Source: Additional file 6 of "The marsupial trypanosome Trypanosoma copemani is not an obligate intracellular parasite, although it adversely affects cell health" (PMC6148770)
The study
The authors incubate Trypanosoma copemani, a blood parasite of Australian marsupials, with cultured mammalian cells and use live imaging and electron microscopy to examine how parasites and cells interact at the cell surface. Two T. copemani genotypes (G1 and G2) are compared with T. cruzi, which multiplies inside cells.

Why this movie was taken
It is a live view of Vero cells (African green monkey kidney epithelial line) on glass, incubated with G2 trypomastigotes, the slender flagellated form. Not all parasites in these cultures transform into trypomastigotes. Single grey panel, apparently differential interference contrast (DIC); no fluorescence colour is visible. Filmed over 8 h; the matching figure legend suggests filming began 8 h after parasites were added, but its wording is ambiguous. There are 91 frames, so about 5 min apart if evenly spaced; the interval for this file is not stated. No clock or scale bar is visible in the frames supplied.

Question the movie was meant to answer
How do G2 parasites and Vero cells interact over several hours, and do the cells' shape, surface or position change?

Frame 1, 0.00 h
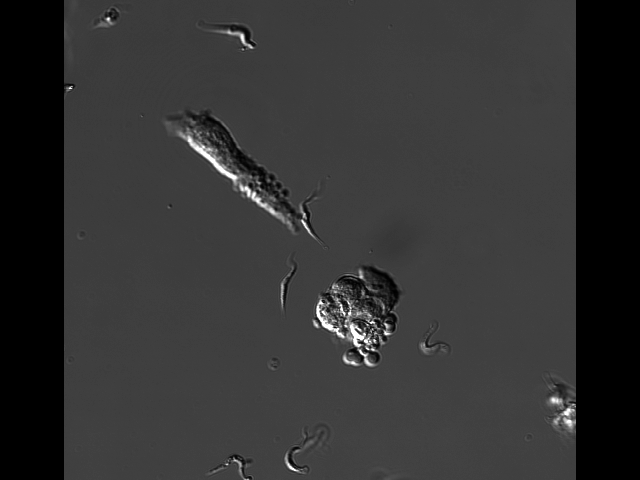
Two kinds of cell share this dish: adherent Vero epithelial cells and free-swimming T. copemani G2. A healthy Vero cell normally spreads flat on glass, held by integrin adhesions and an actin cortex that keeps its membrane tight. A trypomastigote swims by beating a flagellum attached along its body by an undulating membrane; the slender, curved parasites here, some with faint, wavy ends, fit that form, though DIC alone cannot stage each one. T. cruzi enters cells to multiply; the experiment asks whether G2 does so, or acts on cells from outside.

The Vero cells are already far from a spread monolayer. One is elongated, with a thin, probably lamellar margin at one end and small round bumps, either blebs or vesicles, over its other half. A parasite lies against or very near that bumpy end, but one frame cannot separate attachment from a passing touch. Nearby, a clump of rounded cells carries large smooth blebs, where membrane has probably come away from the cortex, suggesting stress or dying cells. Parasites may have caused this, but poor attachment, sparse plating or handling could too, and no uninfected cells are shown for comparison. No parasite is clearly visible inside a cell.

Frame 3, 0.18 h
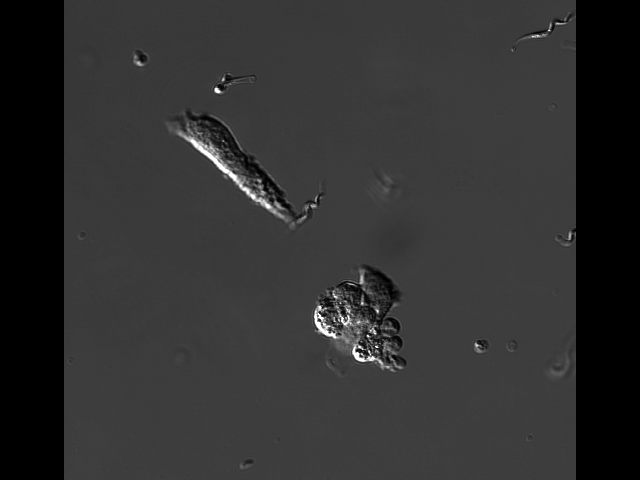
The elongated Vero cell is taking many of its surface bumps back in. The round protrusions standing out along its lower half at the start are fewer five minutes later, and by now most have flattened, although small ones still stud one flank. This favours blebs over rigid or internal vesicles: the actin cortex probably regrows under the lifted membrane and myosin pulls it in, although some bumps could have been shed. The cell's outline and position barely change, so it remains anchored and is still regulating its shape.

The parasite at its tip was gone by the middle frame, and one is there again now, with its thicker end against the cell and its wavy, probably flagellar, end pointing away. That makes contact intermittent, whether by the same parasite or another; the swimmers move too far between frames to follow. The blebs are subsiding even with contact renewed, so no simple cause and effect shows yet.

The clump behaves differently: its large blebs persist and regroup along one side as its lower lobe shifts, consistent with weaker cortical control.

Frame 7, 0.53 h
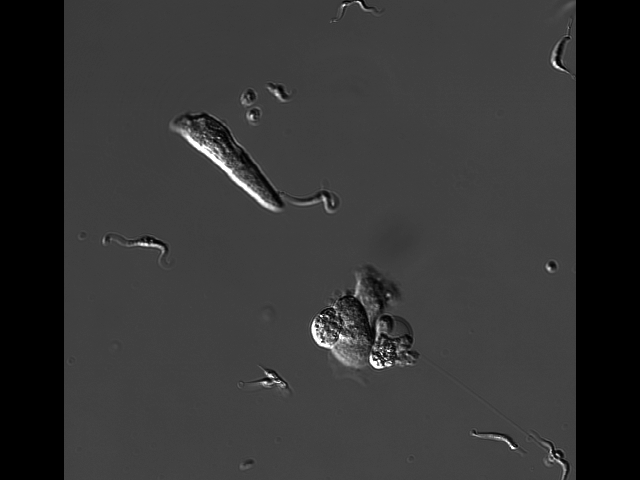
The elongated Vero cell goes through another bout of blebbing and then contracts. Its lower half is thick with blebs again at 0.27 h, yet smooth by 0.36 h, so the smoothing I described earlier was one phase of a recurring cycle rather than steady recovery. Its narrow end then draws back, shortening the cell, probably as adhesions there release and actomyosin pulls the tip in. No parasite visibly touches that tip at the 0.27 h peak, though one is close; another has its slender end against the tip by 0.53 h. Blebbing and visible contact still do not coincide neatly.

In the clump, one cell's separate blebs give way to a large, clear balloon around a smaller lobe. Its lack of visible organelles suggests fluid-filled membrane detached from the cortex, a sign of serious injury. From 0.36 h a taut thread runs from this cell, reaching close to a parasite by 0.53 h. It may be a membrane tether pulled by a swimmer, but a retraction fibre or stray strand is possible.

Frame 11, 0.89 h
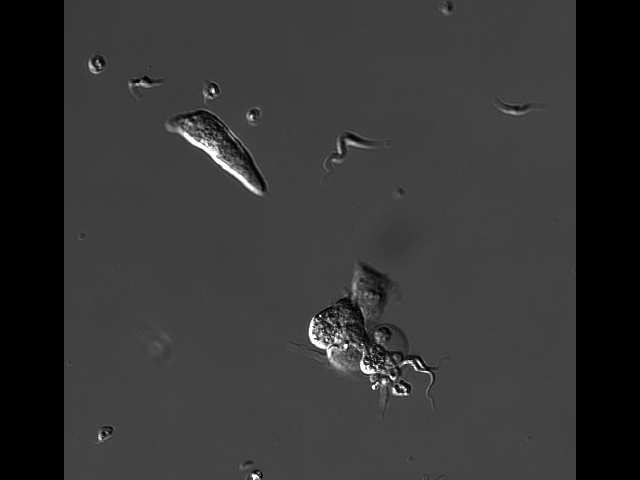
The parasites are now gathering on the most damaged Vero cell, and the taut thread leads to it. At 0.62 h a swimmer lies end-on to the ballooned cell with its far, thin end running into the thread, and a second parasite sits farther out along the same line; at 0.71 h the thread still stretches between an attached parasite and another near its far end. Parasites strung along it favour a membrane tether or sticky fibre that they catch on, and it is no longer visible by 0.80 h. From 0.71 h rounded bodies, perhaps non-trypomastigote parasites or shed blebs, also collect at the cell, and by 0.80 h several slender parasites crowd its edge. Repeated encounters probably become adhesion to exposed membrane or debris; because the cell was already ballooning, damage may attract or trap parasites rather than result from them.

The balloon persists while the lobe inside rounds into a ball, suggesting the cortex has not recovered it. Beside it, the cleft between two cells fades, probably through tighter packing or overlap; fusion cannot be shown.

The elongated cell keeps retracting its narrow end, mostly before 0.80 h, yet stays largely smooth despite renewed parasite contact at 0.71 h. Contact alone does not trigger visible blebbing here.

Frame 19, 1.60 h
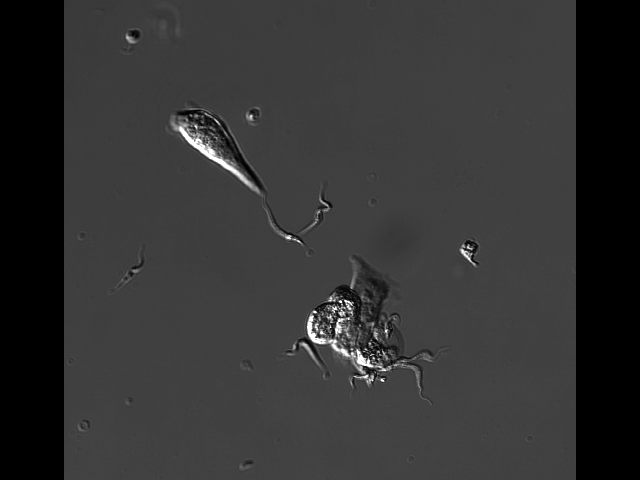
The parasites now hold on to Vero cells for longer, and the elongated cell becomes a second attachment site. Through 1.42 h it changes little as swimmers pass close by. At 1.51 h two slender parasites meet at its narrow end, their wavy, probably flagellar, ends pointing away. By 1.60 h one lies in line with the tip, joined to it by a thin neck that may be its flagellum or drawn-out cell membrane, while the second touches that parasite rather than the cell. The cell has tapered into a teardrop, its tip scarcely moving. Flagellar pulling could help draw the end thin, but so could actomyosin contraction around a remaining adhesion; some narrowing preceded this contact.

On the ballooned cell, parasites stay at one edge throughout, free ends changing posture, which supports adhesion over passing contact. The balloon remains clear until slender parasites reach it from 1.33 h; by 1.60 h it is largely obscured, with only part of its rim visible, so collapse, overlap or entry cannot be separated.

The second clump cell, wedged between the rounded and flat ones, has a pale, probably spread, base. A parasite overlies that base at 1.07 and 1.16 h, whether above, below or inside cannot be told. The base draws in from about 1.42 h, and by 1.60 h the cell has rounded up against its neighbour, probably by contracting as its grip on the glass fails.

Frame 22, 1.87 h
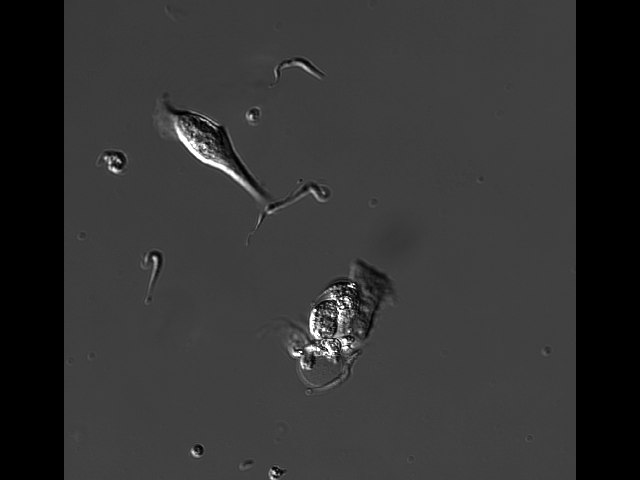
The ballooned Vero cell is still attached to the clump but has been moved around it. At 1.69 h its granular lobe sits beside its neighbours as a ball with parasites on several sides; by 1.78 h it lies beneath them as a ragged band, its clear balloon facing outward. Collapse of the balloon, which I left open earlier, is now unlikely: rotation or overlap probably hid it. Beating flagella of attached parasites could supply the torque, though loss of the cell's own adhesion would make turning easier. The second clump cell, which has just rounded up, now shows a smooth, clear margin around its granular contents, possibly another membrane detachment and a sign that it too is injured.

The elongated cell responds differently. Its broad end extends a thin margin, probably an actin-driven lamella, while its body slims into a spindle. One parasite stays anchored at the narrow end, its free end hooking and shifting, and a second projects from the same point at 1.78 and 1.87 h. The cell therefore still spreads while carrying parasites; neither parasite entry nor renewed blebbing is evident.

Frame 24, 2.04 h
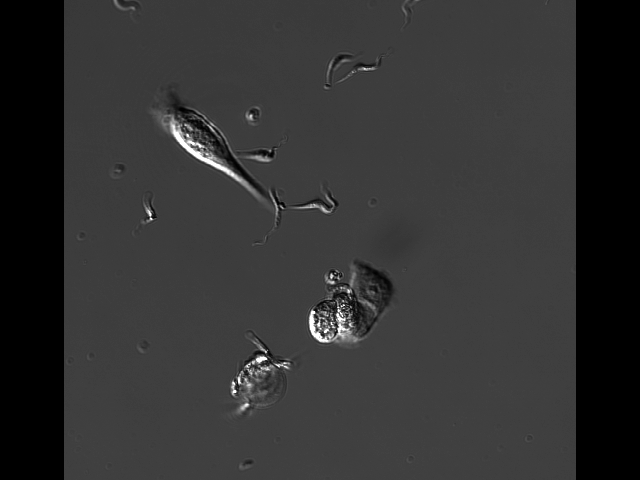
The ballooned Vero cell has broken away from the clump, apparently carrying its parasites with it. At 1.96 h it has swung around its rounded neighbour and touches it only at a narrow contact; by 2.04 h open medium separates them, with slender parasites still projecting from its edge and a faint strand pointing back toward the clump, perhaps a membrane tether. The other cells hold their positions, so this is not a shift of the whole field. Flagellar beating probably supplied the tow once junctions and adhesion to the glass had weakened, though local flow could also move a loose cell.

The elongated cell stays anchored and free of obvious blebs despite parasites at its narrow end and, by 2.04 h, another at its flank. That new parasite's wavy, probably flagellar, end points away, as do those of the two tip parasites at 1.96 and 2.04 h, suggesting contact by the posterior end with the flagellum free to pull. None is visibly entering.

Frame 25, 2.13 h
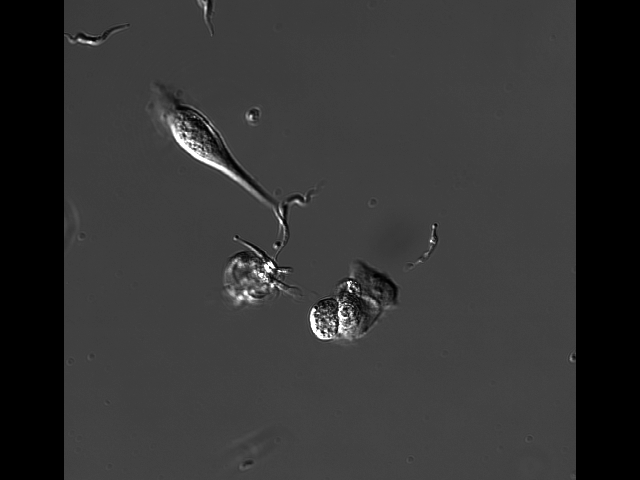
The detached Vero cell is still being carried by its parasites, but it is probably not completely free. In about five minutes it swings from below the clump to beside the elongated cell's tip, keeping a similar distance from the clump, with a faint strand still pointing back. An arc at near-constant radius suggests a membrane tether, so "broken away" may have overstated the separation at 2.04 h. The neighbouring cells barely move, which fits towing by the projecting parasites, though local flow remains possible. Its clear balloon is less distinct and granular material shows across the cell, probably through tumbling; collapse is not established.

At the elongated cell's tip, two parasites remain, and the thin end of one now reaches the arriving cell's parasite cluster, perhaps bridging the two cells. The flank parasite has gone, so that contact was brief, while tip attachment lasts. The elongated cell keeps its spindle shape and shows no blebs, and no entry is visible.

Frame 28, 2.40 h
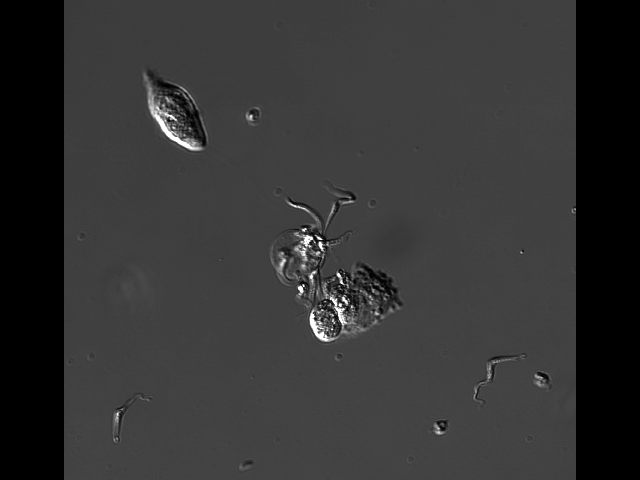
The elongated Vero cell has pulled in its long tail and drawn away from the parasites at its tip. Most of the tail is gone by 2.22 h, leaving a faint straight strand, probably a retraction fibre, that still runs from the cell toward its old anchoring point; by 2.31 h the cell is a compact almond, displaced slightly toward its tapered opposite end. Release of the tip adhesion and actomyosin recoil could explain this, as in a migrating cell's rear, though parasite tugging may have helped break it. The two slender parasites now projecting from the ballooned cell are probably those from the tip. One keeps its outer end beside a small round deposit where the cell's tip had been, so it may link the ballooned cell to that old footprint.

The ballooned cell keeps its clear balloon, which reappears at 2.31 h, so tumbling rather than collapse hid it. A taut strand then runs from its parasite-bearing point to the clump, strengthening the tether idea, and by 2.40 h the cell is back beside the clump, with slender, probably parasite, bodies spanning the gap.

Within the clump, the second rounded cell and the small cap on it lose their smooth outline by 2.31 h, and the flatter neighbour turns coarse and jagged by 2.40 h, suggesting shrinkage or surface blebbing. A curled parasite lay at that neighbour's edge at 2.22 h, but cause is unproven.

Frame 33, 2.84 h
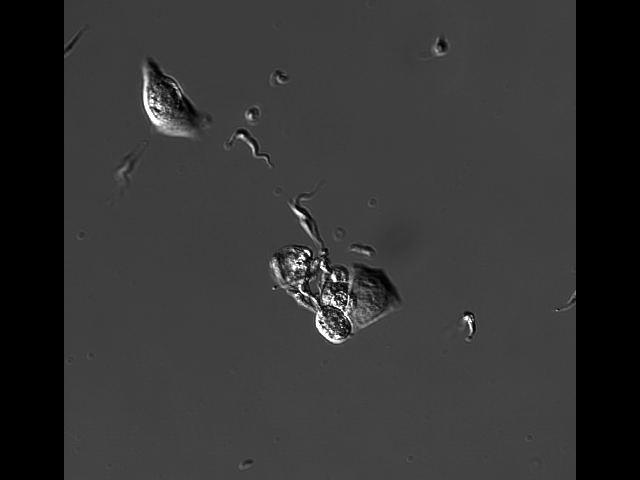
Blebbing in the clump's flat cell proves reversible: its coarse, jagged surface is smooth again by 2.49 h, roughens at 2.76 h and is smooth at 2.84 h. My suggestion of shrinkage at 2.40 h was therefore probably wrong. Its cortex likely still reseals and retracts blebs, as the elongated cell's did earlier.

The ballooned cell stays tied to the clump by slender bodies, probably parasites mixed with membrane strands, that span the gap to the rounded cell. Two parasites keep their bases fixed near its edge. One swings its outer end freely; the other bends along its length but keeps its outer end beside the spot where the elongated cell's tip had been, so it is probably held at both ends. Others lie along the cell's surface at 2.67 h, so adhesion outlasts beating. The cell looks smaller and less clear by 2.84 h; the balloon may be losing volume, but overlying parasites or rotation could explain this.

The elongated cell, free of its tip parasites, spreads a thin margin from the end it had retracted, beginning around 2.67 h. Renewed actin protrusion and adhesion probably drive this, so the earlier contact did not permanently disable it. No parasite entry is evident.

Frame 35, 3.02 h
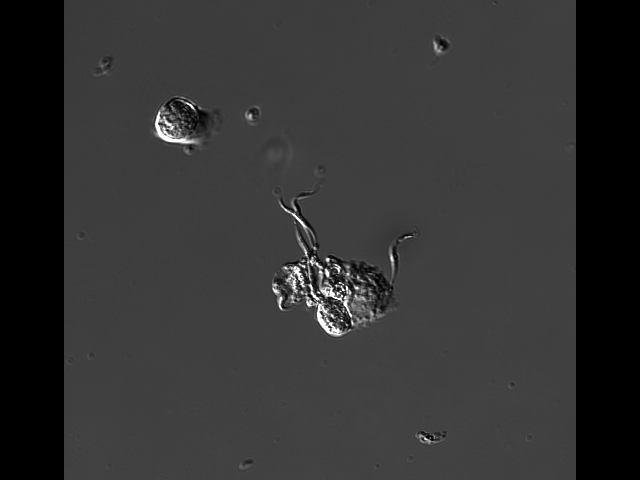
The elongated Vero cell abruptly rounds up. Its new margin still reaches outward at 2.93 h, but by 3.02 h the opposite tapered end has been pulled in and the body is a granular ball with a smooth rim, keeping only a residual skirt on the margin side. Release of that anchored end and actomyosin contraction probably drive the rounding. No parasite is clearly attached beforehand, though a small body lies beneath it afterward; stress or mitotic rounding remains possible.

Parasites fan out like a rosette from one point between the ballooned cell and the clump at 2.93 h, suggesting a shared sticky site, perhaps including parasite-to-parasite adhesion. The ballooned cell blurs, probably lifting off the glass, then reappears lobed, so its balloon may be failing.

The flat cell turns rough and frayed again by 3.02 h, now with a parasite at its far edge. Which came first is unresolved.

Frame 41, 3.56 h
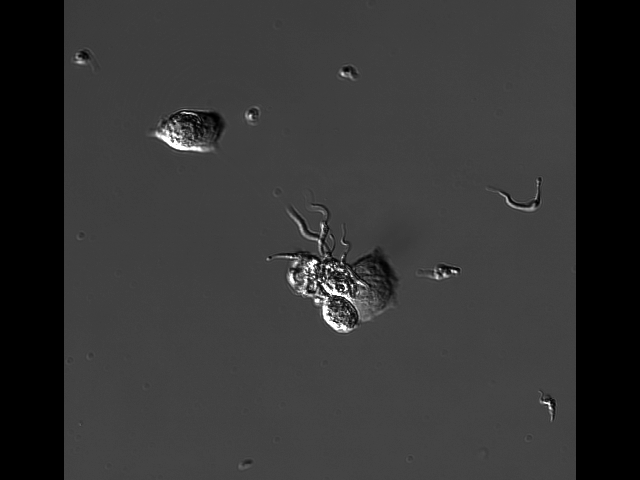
The isolated Vero cell re-spreads quickly: by 3.11 h, one frame after rounding, the ball has regained its pointed end and begun to flatten, and the cell then holds an almond shape. This makes mitotic rounding unlikely. Its adhesions probably reform after a transient contraction.

The clump's flat cell smooths by 3.11 h and stays smooth at every later time point, even as parasites touch its margins through 3.38 h. By 3.47 h its outline is drawn into angular corners, probably adhesion points under cortical tension. Parasite contact is therefore not enough to make this cell bleb, and these contacts are brief.

Adhesion lasts on the damaged cell. The two main rosette parasites keep their bases fixed. One swings its outer end, while the longer one bends along its length with its outer end held near the isolated cell's old tip position. Another projects sideways from 3.47 h. The formerly ballooned cell now looks compact and granular and sits closer against the clump, so its balloon has probably collapsed or been hidden by overlap. Parasite entry is still not evident.

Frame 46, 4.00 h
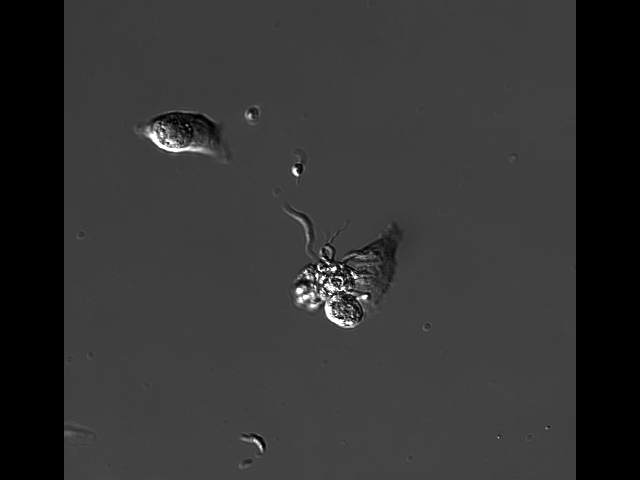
The clump's flat Vero cell is retracting into a narrow fan. From 3.73 h its outer corner extends into a point while the opposite margin draws in, and by 4.00 h its surface is furrowed. Loss of some adhesions with contraction toward those remaining would explain this; parasite bodies overlying the inner edge at 4.00 h could add tension, but the reshaping began earlier.

The isolated cell shows no blebbing after a parasite meets its flank end-on at 3.64 h and leaves by 3.73 h. By 4.00 h it has extended a thin tail back along the line of its old retraction fibre, while its granular body lies toward the other end, suggesting active actin-driven remodelling.

On the damaged cell, the sideways parasite loses its position after 3.56 h, but the longest one stays. Its outer end hardly moves while its body straightens and bends, always beside the round deposit where the isolated cell's tip once gripped. It probably sticks to the glass or to cell remnants left there, and so spans from the damaged cell to a fixed point. The damaged cell becomes lobed without restoring a clear balloon. Parasite entry remains unproven.

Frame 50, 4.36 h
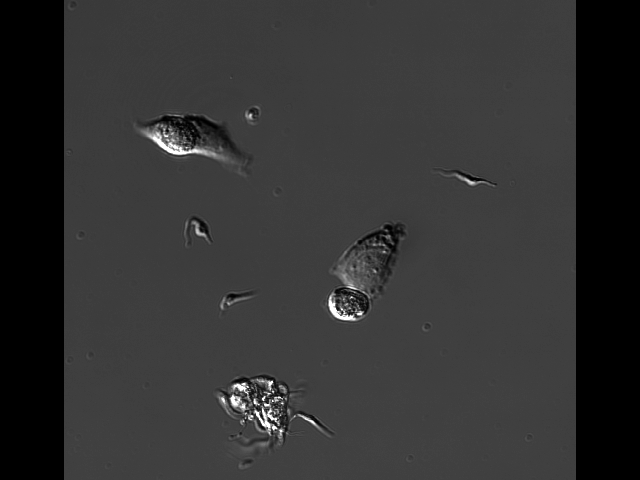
The damaged Vero cell finally tears free of the clump with a cargo of parasites, and the second clump cell apparently goes with it. Through 4.27 h these two lie pressed together against their neighbours, lobed and vesicle-filled, while parasites join and leave their edges. About five minutes later a single crumpled mass lies roughly four rounded-cell diameters away, bristling with slender bodies, with no strand back to the clump. The place the second cell held between the rounded and flat cells is empty, and the mass with its parasites covers about as much area as the two cells left behind, which fits two cells better than one. The rounded and flat cells barely move, so parasite towing after the last adhesions failed is likely, though flow could assist. The longest parasite's outer end held its place until the departure, so its grip was releasable.

The flat cell's furrows vanish with the departing mass, so much of what I called furrowing at 4.00 h was probably overlying parasites, strands or their tension. It keeps its narrow shape, with small bumps at its outer tip that may be blebs.

The isolated cell, meanwhile, steadily extends both ends, showing active spreading. No parasite entry is evident.

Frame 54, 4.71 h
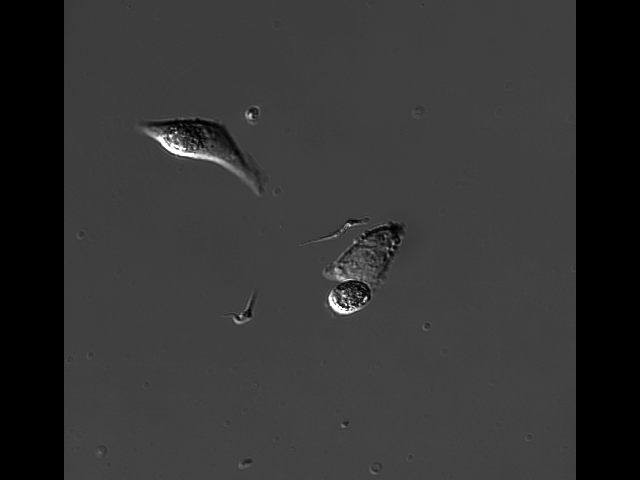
The detached mass, probably two damaged Vero cells, has left view with its parasites by 4.44 h, and the remaining cells now diverge with few parasites around them. The isolated cell lengthens steadily into an arched spindle. Its tail grows toward the spot its tip once held and its granular body flattens, so actin protrusion and new adhesions are probably outpacing contraction.

The flat cell does less well. Its sharp inner corner becomes a blunt, bleb-like knob from 4.53 h, its margins turn beaded and its surface is pitted, then finely wrinkled. Loosening adhesions and a weakening cortex would explain this. Swimmers pass nearby at 4.44 and 4.71 h, but none visibly touches it at 4.53 or 4.62 h, so sustained contact is not needed, although delayed injury remains possible. The rounded cell only tilts slightly.

One parasite holds the end facing the rounded cell at nearly the same spot on the glass throughout, while its body and its thin, probably flagellar, end swing on the far side. It is therefore probably the opposite, posterior end that grips. G2 parasites can stick to glass as well as to cells, so adhesion alone need not signal host recognition or entry.

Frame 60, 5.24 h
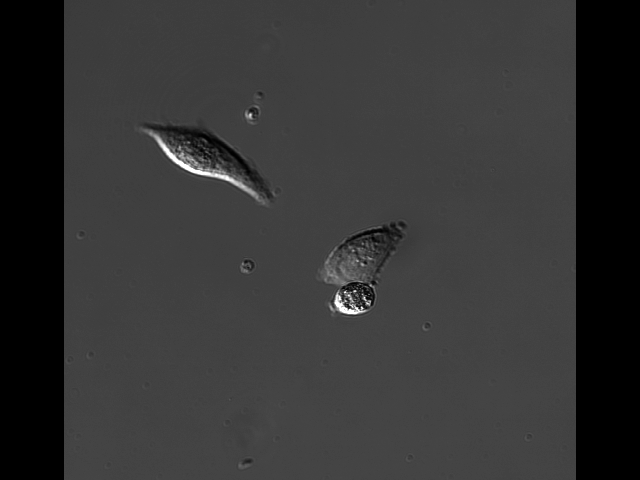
The flat Vero cell is still cycling between blebbing and repair, so my "weakening cortex" at 4.71 h was too pessimistic. Its beaded margin is mostly smooth at 4.80 h, even with a parasite end-on at its outer flank, yet is beaded again at 4.98 h with no parasite touching. A broad bulge or fold forms along that edge at 5.07 h and is gone by 5.16 h, after which the inner corner broadens into a thin, probably lamellar, margin. Its cortex probably still retracts blebs, although small ones persist at the outer tip.

The isolated cell keeps its spindle shape while its granular body shifts toward the middle, as adhesions at both ends hold. At 5.07 h a parasite lies across it, its thick end outside one flank and a faint, probably flagellar, thread beyond the other. It is gone about five minutes later, which suggests passage over or under the cell rather than entry.

The parasite anchored to the glass has left by 4.80 h, so that grip was reversible.

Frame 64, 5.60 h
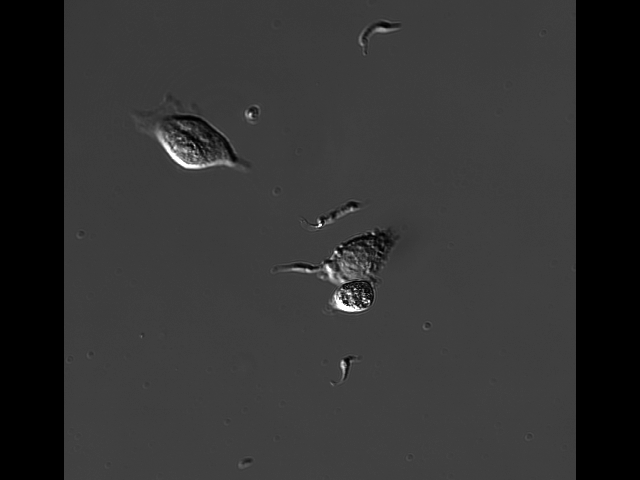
The isolated Vero cell is polarising, with one end retracting as the other spreads. Its tail toward the flat cell shortens through 5.51 h, leaving a faint strand at 5.42 h, probably a retraction fibre, that points back to the spot it had reached. The opposite end fans into a ragged, lamella-like margin, and the granular body shifts slightly that way. Adhesions I described as holding at both ends at 5.24 h have therefore released at one. A bent parasite lies partly across the spreading end at 5.33 h, with a fine, probably flagellar, whip hanging outside the cell, but it is gone by 5.42 h, so a lasting pull is unlikely.

Swimmers also return to the flat cell, and from 5.42 h one lingers just beyond it, but the cell's surface keeps its own rhythm: rough at 5.33 h with no visible contact, smooth at 5.42 h with a twisted parasite at its inner corner, and beaded at 5.51 h after that parasite leaves. By 5.60 h it is strongly blebbed, with a parasite end-on at the same corner. The corner tapers toward the parasite at 5.42 h, perhaps from tugging or the cell's own tension. The hidden tip at 5.60 h leaves entry unproven.

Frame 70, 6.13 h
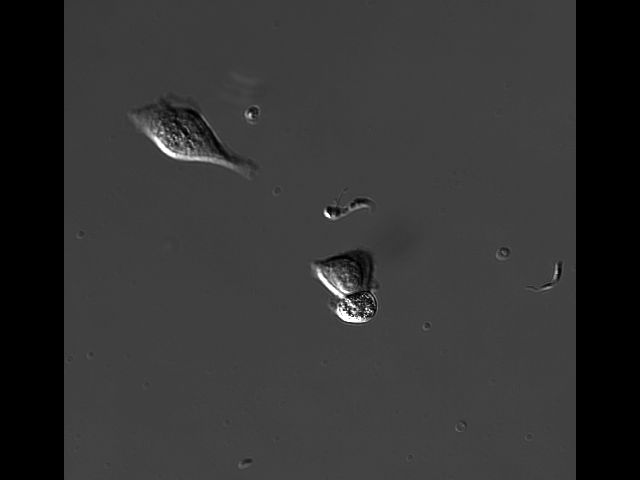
The flat Vero cell goes through another blebbing cycle with little sign of parasite control. By 5.69 h the parasite has left its inner corner, the surface is smooth and a thin, probably lamellar, margin has spread there. Bumps return at 5.87 h and crowd that corner at 5.96 h with no visible contact, then smooth again by 6.04 h. Its cortex probably still repairs itself repeatedly. By 6.13 h the outer corner has retracted, leaving a domed body with a thin skirt, likely through local adhesion loss and contraction. A parasite beside the rounded cell at 6.04 h leaves within about five minutes.

The isolated cell keeps its spread margin but re-extends and broadens its tail, so the polarised retraction I described at 5.60 h was temporary. A notch along its edge comes and goes without visible parasite contact.

Between them, a parasite stays in place while one end swings and folds, probably gripping the glass. No entry is evident.

